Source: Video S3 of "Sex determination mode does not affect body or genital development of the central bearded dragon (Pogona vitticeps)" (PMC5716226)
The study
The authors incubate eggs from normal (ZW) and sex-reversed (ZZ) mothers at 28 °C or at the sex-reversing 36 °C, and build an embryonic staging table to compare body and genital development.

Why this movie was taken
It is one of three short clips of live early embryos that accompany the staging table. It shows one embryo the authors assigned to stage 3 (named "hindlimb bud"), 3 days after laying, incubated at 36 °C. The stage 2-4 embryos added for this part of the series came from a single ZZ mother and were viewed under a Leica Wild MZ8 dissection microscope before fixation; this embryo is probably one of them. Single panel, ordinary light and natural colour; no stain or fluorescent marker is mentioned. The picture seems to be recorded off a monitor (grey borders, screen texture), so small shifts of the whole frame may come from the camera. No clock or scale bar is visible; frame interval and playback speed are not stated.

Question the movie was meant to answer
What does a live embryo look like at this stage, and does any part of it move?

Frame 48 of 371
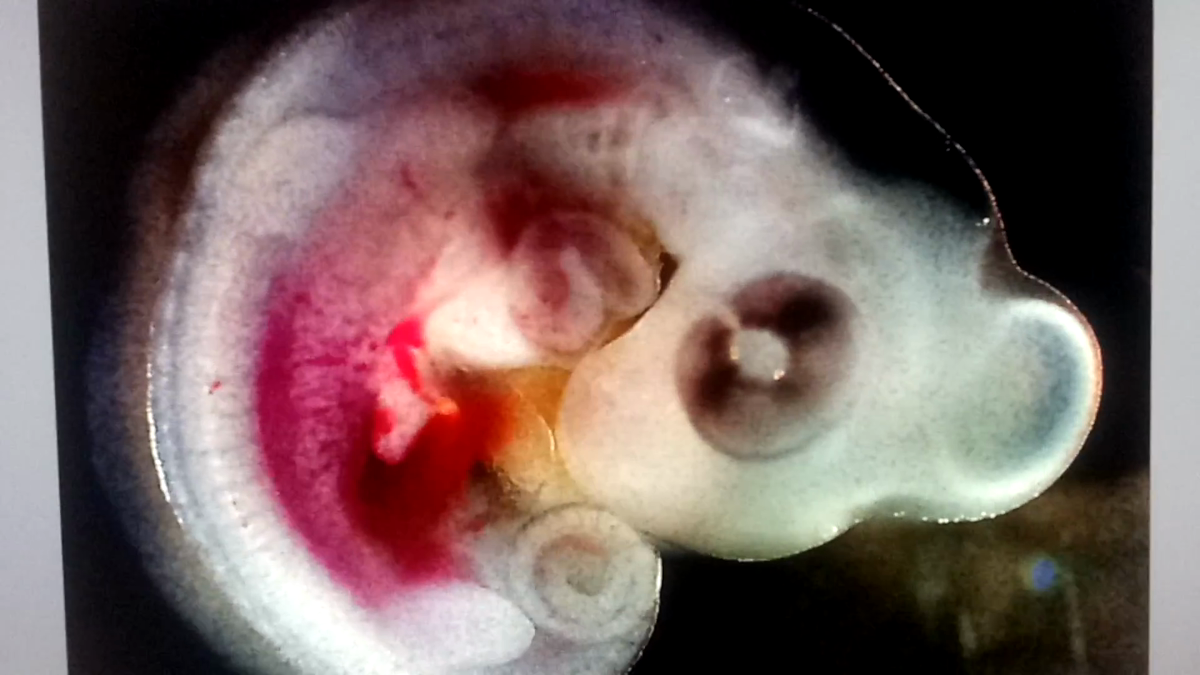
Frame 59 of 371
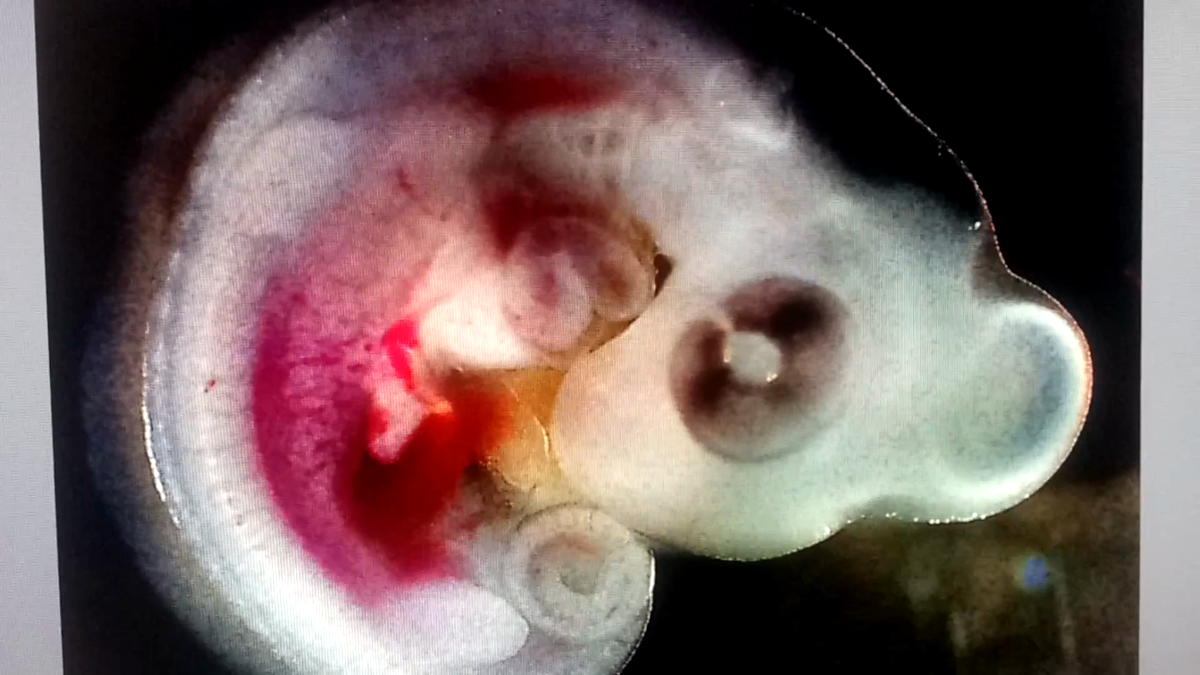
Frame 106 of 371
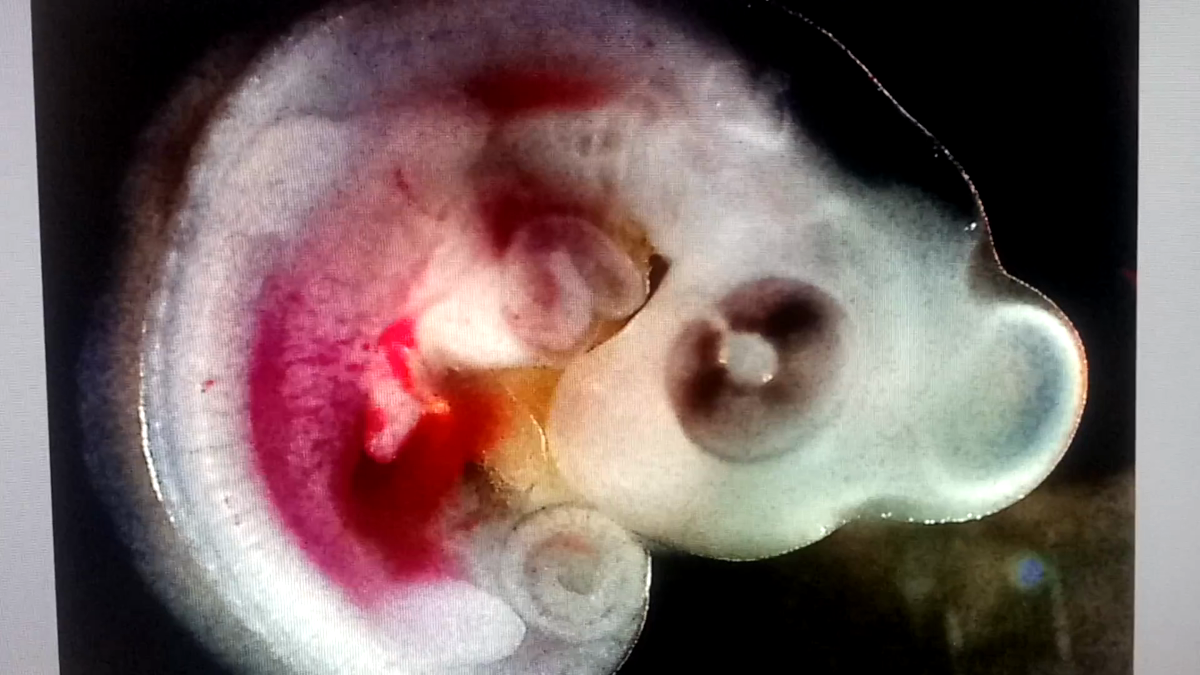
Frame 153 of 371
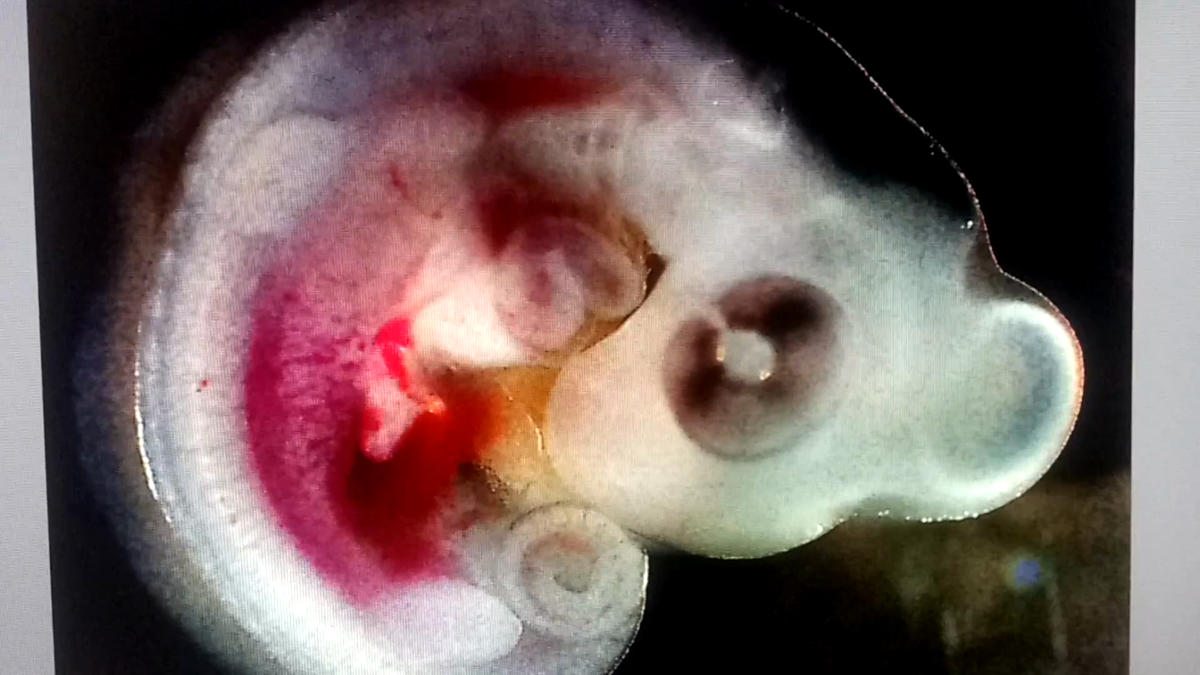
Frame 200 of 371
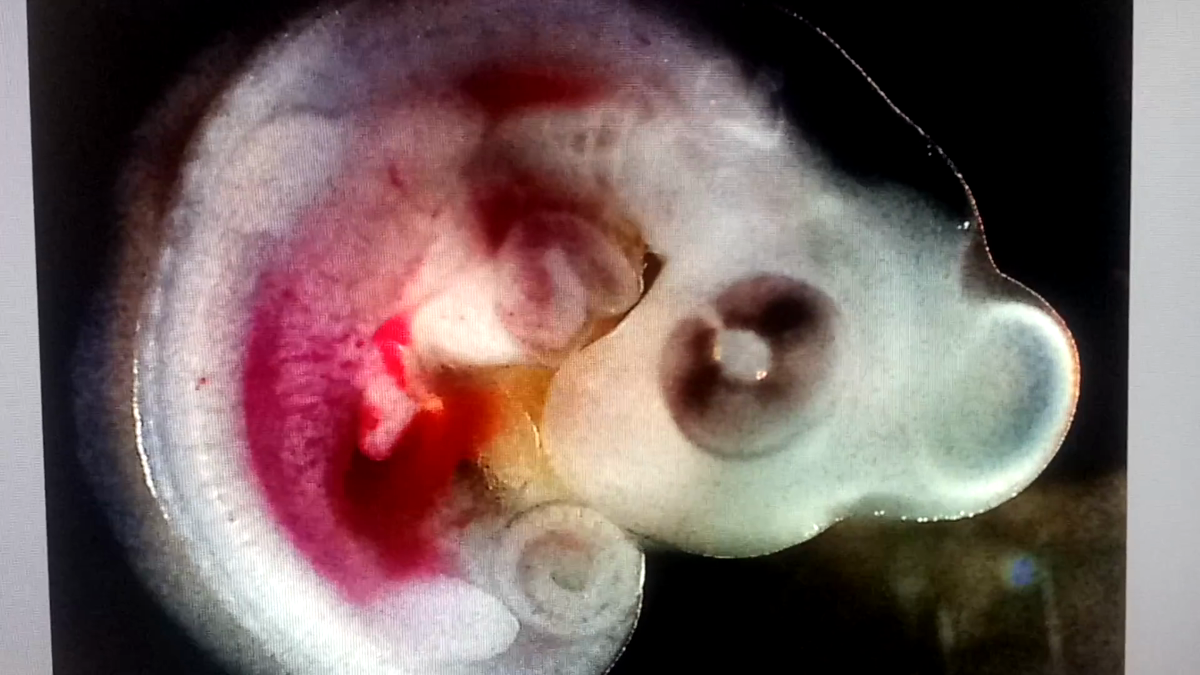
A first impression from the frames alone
The ventricle answers only every second atrial beat, steadily, for the whole clip. Seen, from the dense viewing recorded in the notes: the dorsal chamber pales at about frames 42, 88, 132, 177, 222, 267, 313 and 360, while the ventricle contracts only at about 53, 144, 233 and 323. Established: 2:1 atrioventricular conduction occurs when an impulse meets refractory tissue, and cooling or low oxygen can slow recovery. Inference: this is 2:1 block, probably brought on by handling or cooling after the egg was opened. The notes say the stage 2 clip beats one to one at a similar atrial interval in frames, so atrial pacing may be normal and only the ventricular response altered, if both clips share a frame rate. A stage- or temperature-dependent conduction limit would be worth knowing in a species incubated at 28 and 36 °C. Main doubt: the unanswered pallor could be passive emptying into the relaxing ventricle, although it starts a few frames before the ventricle darkens.

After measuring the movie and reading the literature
Lizard embryo's ventricle skips every second atrial beat
In this clip of one bearded dragon embryo the blood-filled upper chamber of the heart pales eight times at even intervals, as if beating, while the main pumping chamber contracts only four times, each time after every second paling.

Two tests that would settle this are missing: electrical recording of both chambers and movement of the deep atrial wall. Wall tracking was tried and failed. Atrial contraction is therefore inferred from pallor.

What is seen, in one embryo, is this. The heart has a dark, blood-filled region behind (atrium, by position), a lower lobe with a red pool (ventricle) and a lobe that reddens as that pool empties (bulbus). After camera drift was removed, the ventricle empties abruptly four times, at frames 53, 143, 233 and 323. The atrial region pales eight times, about every 45 frames; four pallors are answered and four are not. The 45-frame rhythm is several times stronger there than in three control areas, although the controls have irregular single peaks of similar size, and neighbouring atrial patches are unclear. A spatial template from the four answered events matches three of three testable unanswered ones, and nothing in between. Answered beats reach the ventricle after 12-15 frames, four of four. The first reader's observation is confirmed.

Passive emptying is the main rival. Against it, atrial half-rise leads the main ventricular darkening by 11-12 frames in four of four unanswered events, and the atrium recovers while filling goes on. For it, the averaged ventricular trace slips slightly as the atrium pales. I keep 2:1 coupling at about 82%.

The mechanism is untested. The ventricle stays pale for 41-43 frames, nearly a whole atrial cycle, so an unanswered impulse would arrive about when darkening begins (inferred). That suits a refractory ventricle, but a pale ventricle may only be empty. Block in the canal would look the same. Cooling, low oxygen or handling are plausible causes; the passages read give no filming temperature.

Neither sister clip shows a skipped beat. The stage 2 outflow beats seven times at about 47 frames, close to the stage 3 atrial interval if frame rates match; its atrial patch does not lead the outflow, so one-to-one conduction there is likely but not proved. The stage 1 tube beats about every 61 frames. One embryo per stage supports no stage or temperature claim.

The paper reports only a beating tube. Two-to-one block is well known in zebrafish larvae. Ten searches found no reptile embryo case, so this is one new instance of a known arrhythmia, quite possibly caused by dissection. The decisive test is to film and voltage-map embryos in the opened egg at 36 °C, then cool them stepwise.

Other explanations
1. Passive emptying of the atrium into a relaxing ventricle, about 12%: favoured by the small early slip of the ventricular trace and by filling starting near each unanswered pallor; opposed by the 11-12 frame lead of the half-rise over the main darkening (4 of 4), the early atrial recovery and the answered-type spatial pattern (3 of 3). 2. Ventricle excited at every beat but contracting invisibly on alternate ones, about 5%: no step seen, voltage not recorded. 3. Block in the atrioventricular canal (damage or slow conduction) versus refractory ventricle: both are kinds of 2:1 block, and the film cannot separate them. 4. Stage- or 36 °C-specific limit: one embryo, no 28 °C clip, not testable. 5. Drift, flicker, screen or compression artefact, about 1%: controls lack the 45-frame rhythm and compression jumps in a head patch are irregular.

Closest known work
Nearest, opened: PMC7844309, review of zebrafish larvae in which hERG blockers or the breakdance mutation prolong the ventricular action potential so that only every other atrial beat captures the ventricle. Same 2:1 rhythm and one candidate mechanism; differs in being a fish, with drug or mutation, and with electrical recordings. What is left as new: a single filmed instance in a lizard embryo with no drug or mutation stated. Also opened at passages: PMC5715694, 2:1 block by infrared or optical pacing, and sensitivity of heart cells to anoxia and temperature; PMC3439475, anole hearts have a myocardial slow atrioventricular canal and no insulated node; PMC3673951, snake and lizard heart development with movies of beating snake embryos, movies not seen; PMC3236780, reptile embryo heart rates only; PMC4806623, lizard embryo heart rate under warming. None of the passages read reports block in a reptile embryo. Listing only: PMC3001871, PMC10531093. Ten searches matched titles and abstracts of open papers only; older chick and reptile work may lie outside.

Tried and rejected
Spectrum over the heart: peaks at about 90 and 45, but 45 is a harmonic of 90, so not used as proof. Neighbouring atrial and vein patches: no clean rhythm. Atrial wall tracking by dark centroid: irregular peaks, did not follow the beats; gives no support. Stage 2 presumed atrial patches: one noisy, one in step with the outflow with no lead; the first stage 2 stabilisation missed vertical drift and was redone. Early stage 1 frames shift too much and were not scored. The spatial-template window also includes the upper edge of the ventricle and outflow, which move too, so it is not purely atrial. Frame rate is unstated; no absolute rate is claimed.

